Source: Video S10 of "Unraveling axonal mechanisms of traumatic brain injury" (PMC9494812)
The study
The authors grow human neurons, differentiated from H9 embryonic stem cell-derived neural stem cells, in microfluidic chambers. Axons cross a flow channel, where a syringe pump draws medium perpendicular to them to apply a hydrodynamic force. They study the immediate response of axon structure and function to this injury.

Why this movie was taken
It is one of several transport recordings with different cargos. Neurons were transduced with Synaptophysin-GFP (shown in grey), which labels synaptophysin vesicles. Particles were tracked in IMARIS over the whole movie; red balls appear to be the tracked spots, and coloured lines their tracks, coloured by time (bar labelled "Time", without numbers). Single panel, confocal live imaging, 63x objective, 1 frame per second, 280 frames. The general protocol is about 30 s pre-injury (10 µL/min), 90 s injury (100 µL/min) and 150 s post-injury (10 µL/min); exact stage times are not marked in this movie. No scale bar is visible, and the frames do not mark which end leads to the cell body.

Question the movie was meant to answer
How do synaptophysin particles move along the axon before, during and after the applied flow?

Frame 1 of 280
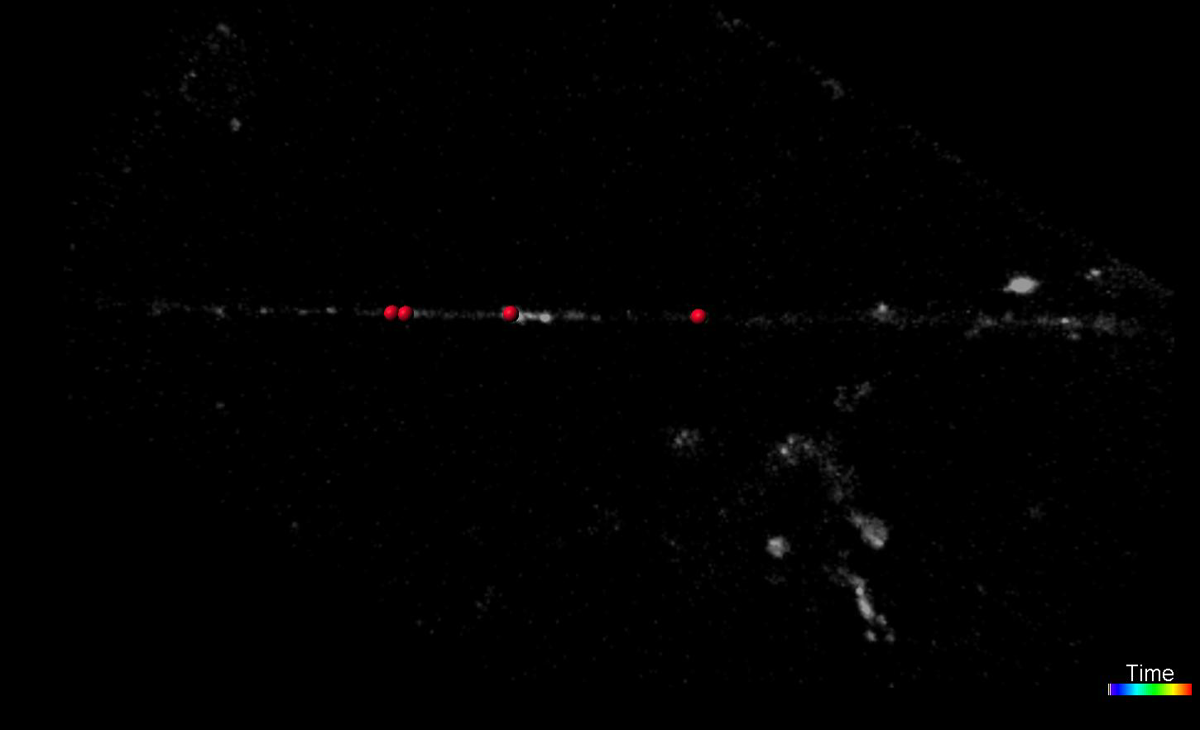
A single human axon spans the flow channel as a thin, nearly straight process, carrying synaptophysin, a membrane protein of synaptic vesicles, toward future release sites. From other neurons we know that synaptophysin leaves the Golgi in precursor vesicles, which kinesin-3 motors such as KIF1A pull along microtubules toward the plus ends at the axon tip, while dynein returns some cargo toward the cell body. Individual carriers typically run, pause and sometimes reverse, so this traffic depends on intact microtubules, ATP and regulated motors. The experiment asks whether sideways drag on the axon disturbs it, either by straining the microtubule tracks or through signals such as calcium entry, which is known to halt some cargos.

By the protocol, the axon should now be at the gentle baseline flow, and its straight course shows no obvious deflection. Synaptophysin-GFP is uneven along it: faint puncta are scattered through the shaft, and a brighter cluster near the middle probably marks several paused carriers or a forming presynaptic site. Four particles are tracked, including a close pair, but one frame cannot show which are moving, or which direction is anterograde. The labelled patches off the axon are probably pieces of other neurites or cells.

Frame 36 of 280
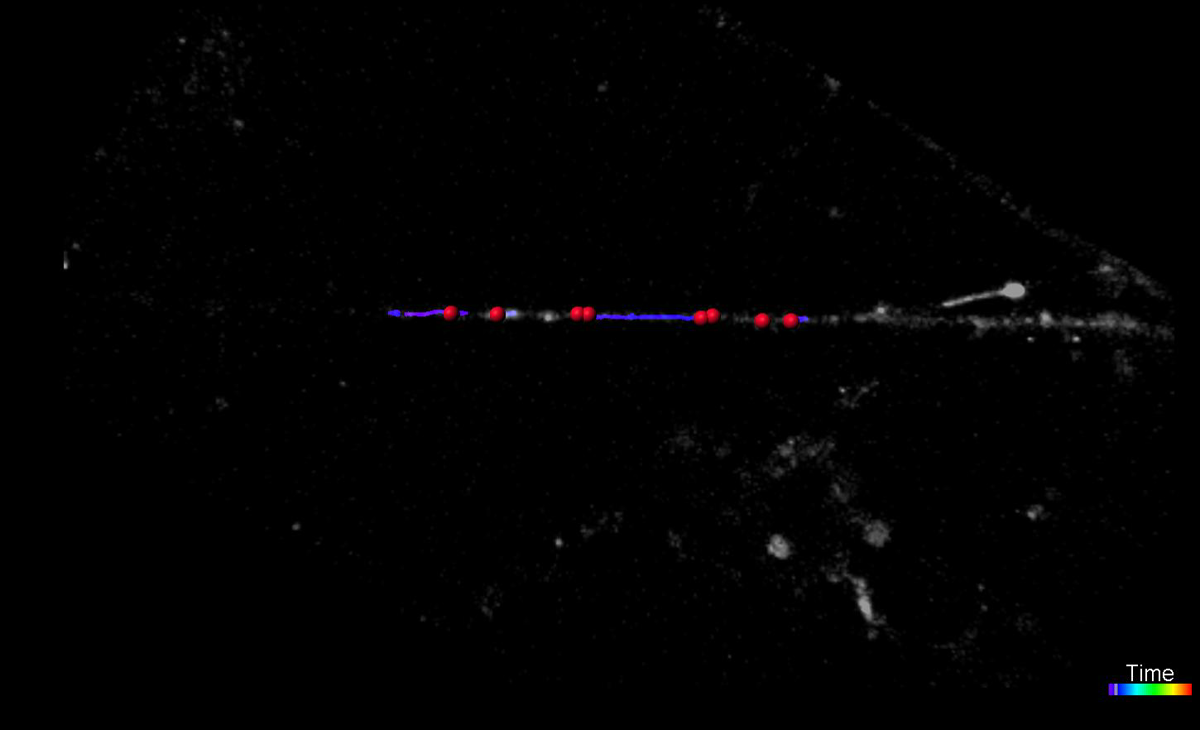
The axon's synaptophysin carriers are a mix of runners and parked cargo, as expected when motors alternate between engaged and tethered or idle states. One of the close pair runs toward the central cluster for about 12 s, slips back slightly and pauses, while its partner stays put until its spot is lost. A second carrier, first tracked beyond the cluster, starts slowly, speeds up and covers the gap to a stationary particle, where the two now sit side by side. Both long runs share a direction, so the same motor type, probably kinesin-3, may drive them, but axon polarity is unmarked. The particle at the cluster's edge, still for 30 s, has just slid the other way between about 33 and 36 s, around the nominal flow onset; the shaft is not yet clearly bent, so this cannot be tied to force.

Beside the far end, a bright bulb that first stood alone just off the shaft now trails a thin labelled stem, which lengthens toward the axon while the bulb drifts only slightly the same way. It may be a bouton-like swelling on a side branch or crossing neurite, drawn out by tension or moving into focus.

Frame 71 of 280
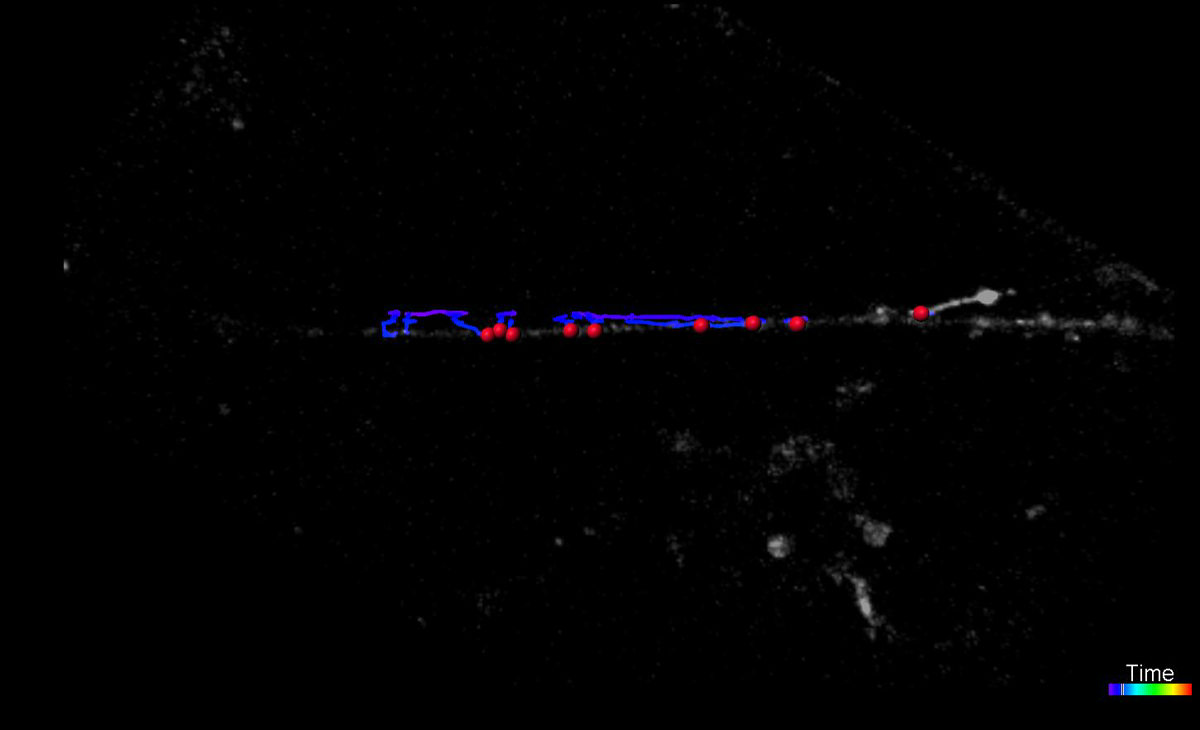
The axon is now taking a sideways load, and its bow grows in two stages. The shaft begins to sag at about 37 s, soon after the nominal onset, deepens slowly, then lurches between about 63 and 67 s, most in the stretch around the cluster and the former close pair, while its far end and the off-axon patches stay put. This points to drag on an axon anchored at its ends rather than stage drift. The cluster-edge particle's move at 33–36 s therefore fell just as the load arrived, so force remains a possible cause.

Transport continues through both stages. The first long runner passes the stationary particle from about 37 s and reaches another parked one by 43 s. From about 58 s, a second carrier leaves a paused pair beyond the cluster, runs in the same direction and passes the same stationary particle at about 67–70 s. A third resumes its run toward the cluster. The tracks and motors therefore probably still work, and parked cargo is no absolute barrier. The steep cross-axis steps in the tracks are carriers riding the shaft.

Beside the far end, the bulb's stem reaches close to the shaft at about 45 s, and the bulb drifts closer too.

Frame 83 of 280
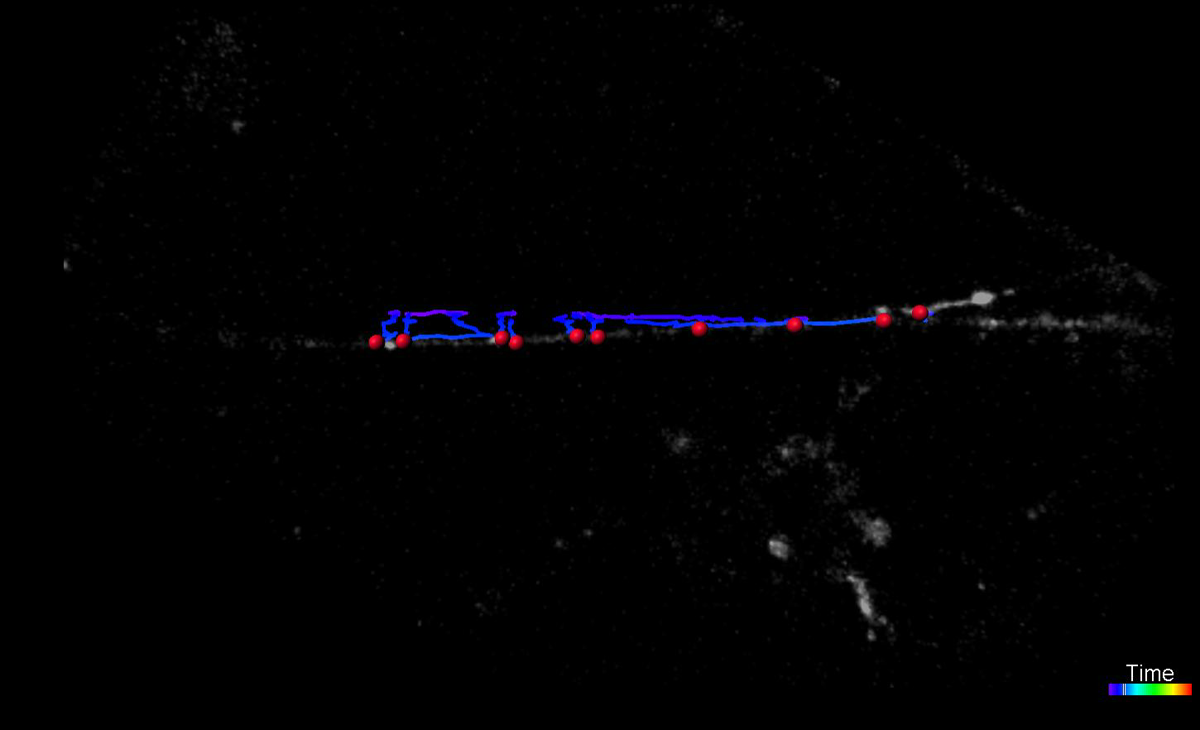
The axon now carries synaptophysin in both directions while the sideways load still bends it. One carrier leaves the trio near the cluster and runs opposite to the earlier long runs, quickly at first, then slowing from about 77 s to stop near where the close pair once sat. It may be the recent arrival reversing, or a neighbour departing as the arrival parks. Because axonal microtubules are known to be mostly uniform in polarity, opposite runs suggest kinesin and dynein are both active.

The other runner slows beside a second parked carrier, passes it at about 76 s, then accelerates and slows again by 83 s at a bright patch near the far end. The obstacle therefore did not block it; it perhaps changed track or detoured around it.

The bow deepens gradually in the same stretch, yet parked carriers move mainly with the shaft. Probably their anchors and the tracks are holding, with no general transport arrest so far.

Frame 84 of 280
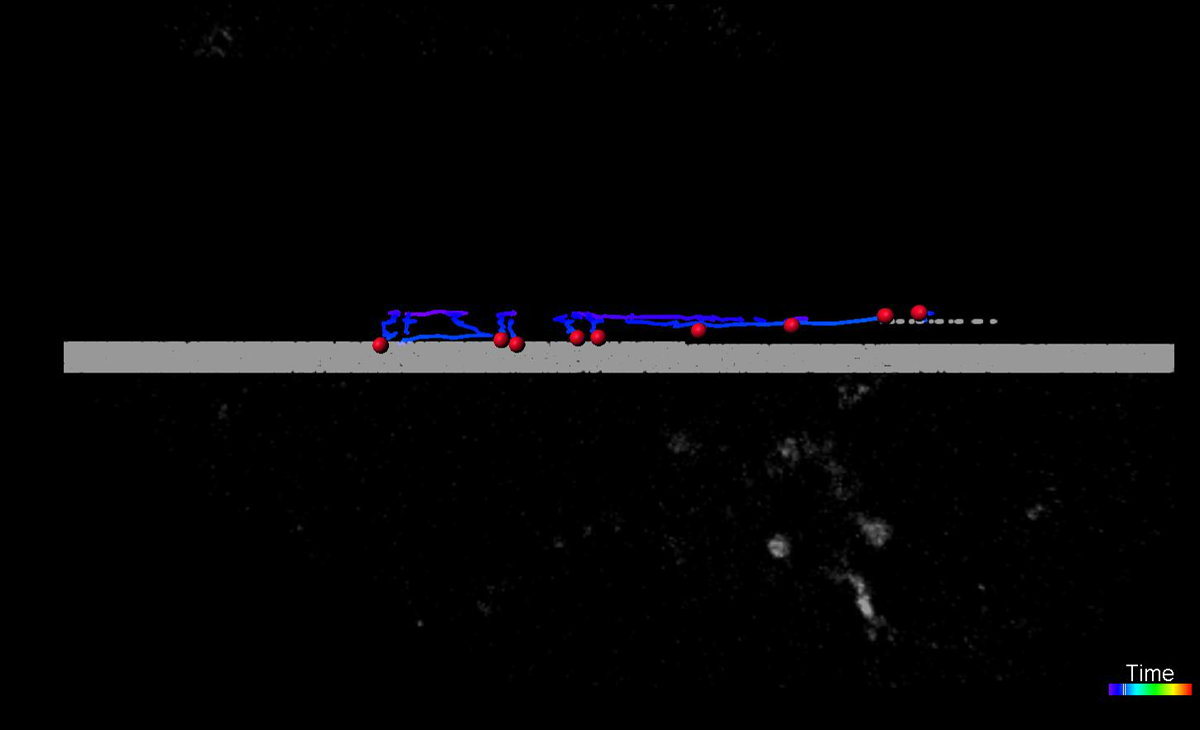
The axon shows no biological change that can be read from this one second. The uniform, straight-edged band across the whole field is not a flood of synaptophysin. It probably comes from a brief detector or scan failure: signal is also missing from a broad strip above it, including part of the axon's far end, while the off-axis patches below look unchanged. A real release or pile-up of vesicles would follow the axon's slender, curved outline and could not fill its surroundings with such sharp borders in a second.

The tracked carriers stay almost where they were, including the runner that had slowed near the far end. However, the signal beneath many of them is hidden, so their positions may be interpolated and say little about motor activity. One of the two spots where the reverse runner stopped is lost, most likely to masking rather than cargo loss. Whether the axon is still bowed, and whether transport continues, must be judged once its signal returns.

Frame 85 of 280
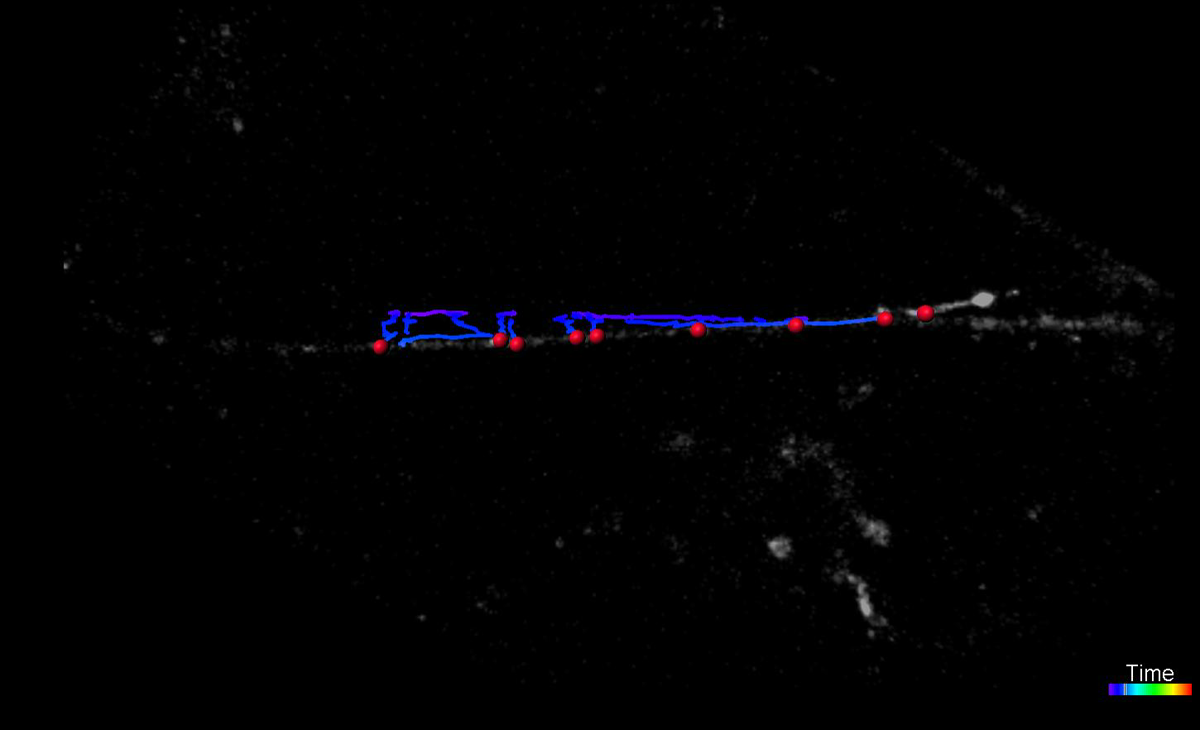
The axon comes through the one-second signal failure intact and still loaded. Its synaptophysin-labelled shaft is again traceable across the field, displaced to the same side as before and rising toward both ends, as expected for a cable held at its ends under continuing sideways drag. The immediate return of the normal pattern supports the view that the band was an acquisition fault, not a burst or pile-up of vesicles.

The parked carriers reappear at nearly their previous places along the bowed shaft, so their anchoring probably held. The runner near the far end also stays put, and the particle just beyond it shifts only slightly, too little to call a motor-driven run. The reverse runner's lost spot has not returned although faint signal persists near its last position; its track may simply have been broken, so its fate is unknown. One second cannot show whether long-range transport has resumed.

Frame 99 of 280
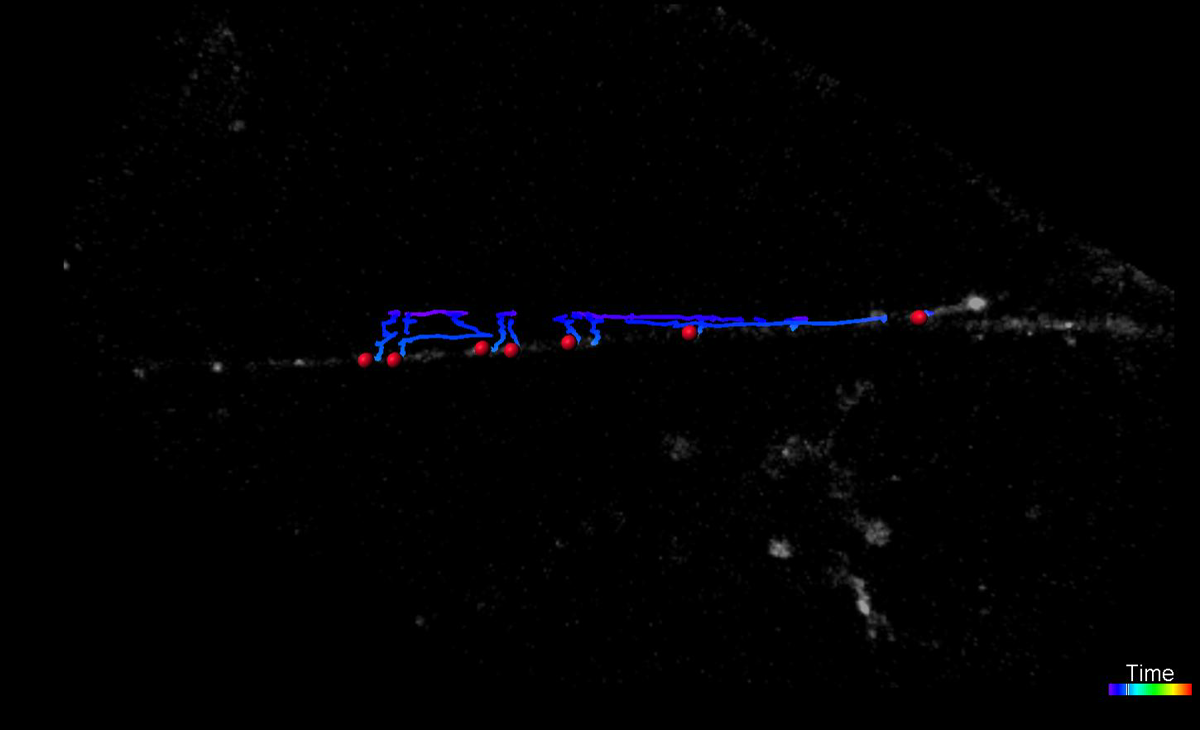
The axon is yielding further to the sideways load, while its tracked synaptophysin carriers make no long runs. The bow deepens gradually around the former close pair and the cluster, and the outermost stretch is carried the same way, so it now rises only slightly toward its end; its support on that side probably lies outside the field. The cluster's carriers, the outer pair and the cargo beside the far bulb also slip lengthwise in the same direction, while off-axon patches hold still. That suggests the shaft is being pulled along, not that every motor is stepping together.

One member of the pair near the cluster moves farther than its partner, widening their gap: perhaps a slow motor-driven creep or local stretch. The reverse runner's spot returns and rides the bend, so it had parked. The forward runner's spot is lost early, though faint signal remains there. In the last two seconds the outer stretch fades while the far segment brightens, as if the focal plane had tilted relative to the axon, so lost or dim cargo there need not have moved. Transport may be quieting, but with several tracks ending, arrest is unproven.

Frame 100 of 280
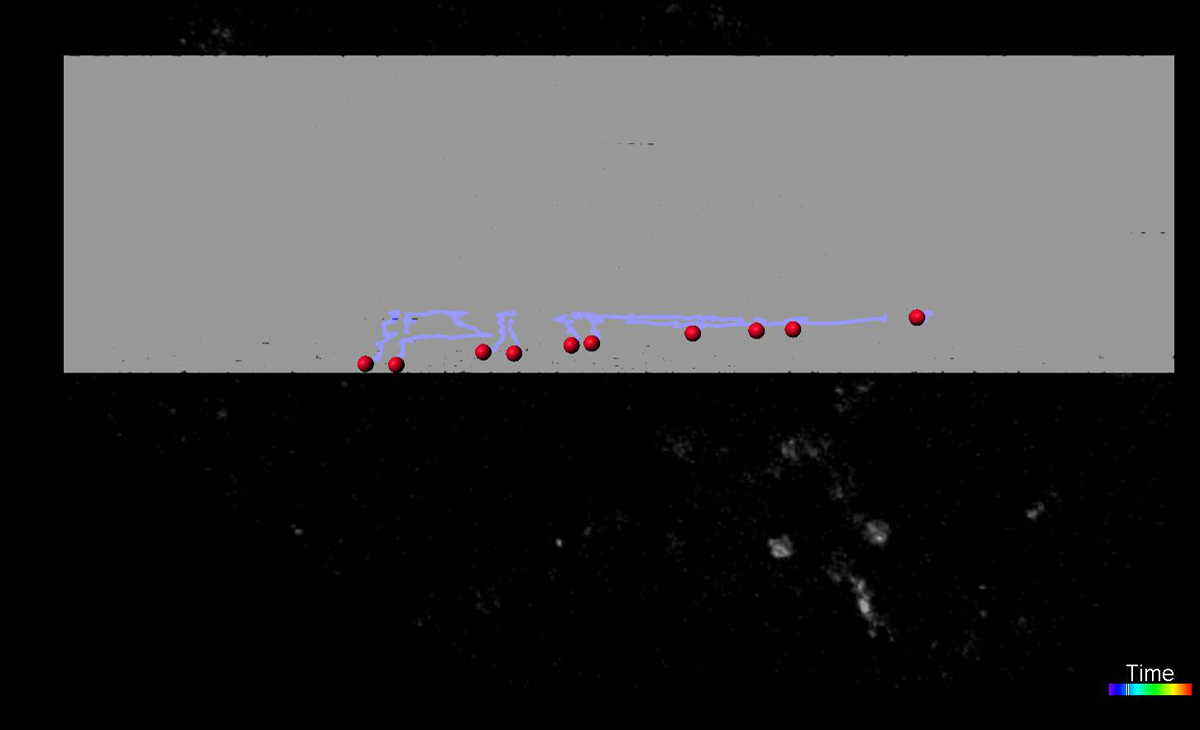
The axon shows no readable change in its own synaptophysin this second. The sharp-edged band that hides it is almost certainly the same kind of acquisition fault as at 84 s, now covering the whole shaft, because vesicle cargo cannot fill the surrounding medium so uniformly while the off-axon patches below stay as they were.

The tracked carriers shift slightly further in the direction of the bow, more around the former close pair than near the far end. That pattern would fit an axon still sagging under load, but with the signal hidden these positions may be interpolated, and the step is too small to count as an event. No carrier makes a run. Three spots appear along the shaft, one beside the cluster's pair and two farther along. They are probably parked cargo picked up by the tracking, not vesicles that arrived within a second, so some recent losses of spots may reflect detection rather than departed cargo. Whether transport is quieting remains open until the signal returns.

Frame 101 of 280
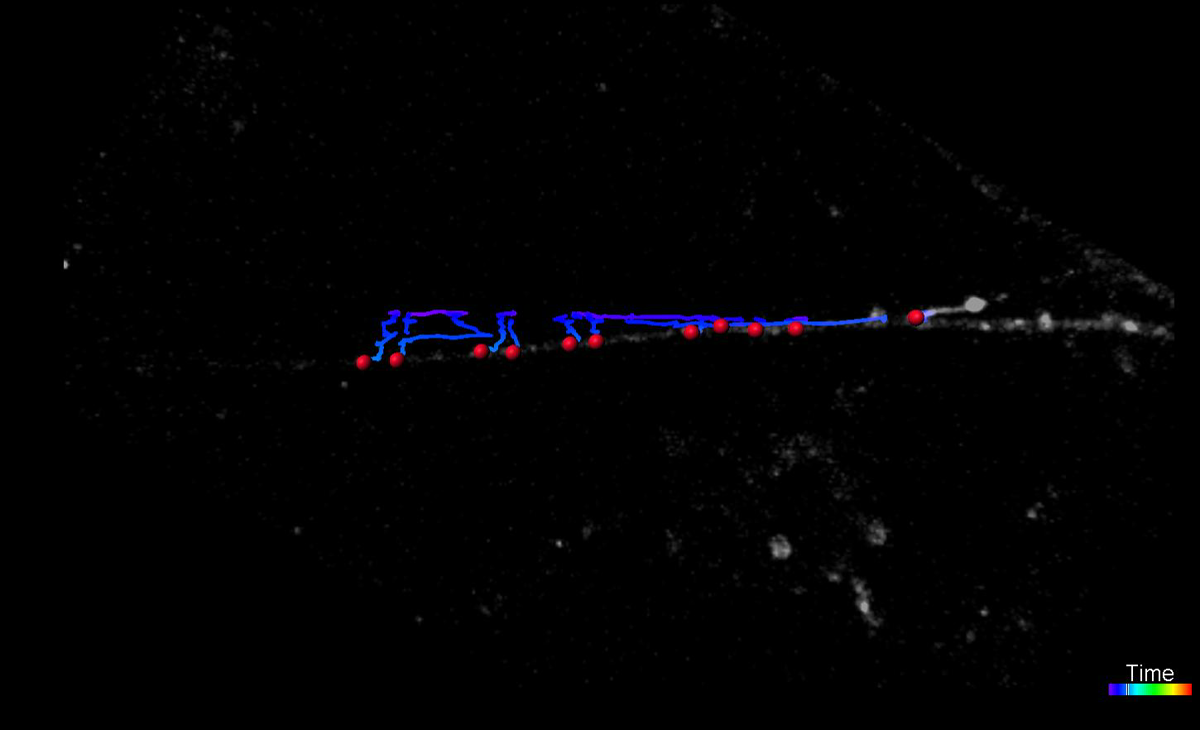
The axon is again traceable after the one-second signal failure, still displaced to the same side and apparently continuous, so neither the load nor the fault has visibly severed it. The cluster's carriers keep the small extra displacement marked at 100 s, so that step was at least partly real sagging; only the inner member of the former close pair moves back toward the original axon line, as localisation error would allow.

The shaft's far segment now looks much brighter and more beaded than before the fault, while the outermost stretch has dimmed. This opposite change fits the focal plane shifting along a tilted axon, so the beads are probably varicosities or presynaptic accumulations coming into focus, not swellings made within a second. The bulb beside this segment is still separate from it, its stem meeting the shaft near the far bright patch.

The synaptophysin carriers make no long runs, and most sit within a small jitter of their last positions. A newly tracked spot appears between parked carriers, most likely cargo detected again rather than an arrival. Anchoring seems to hold, but whether motors have quieted needs a longer interval.

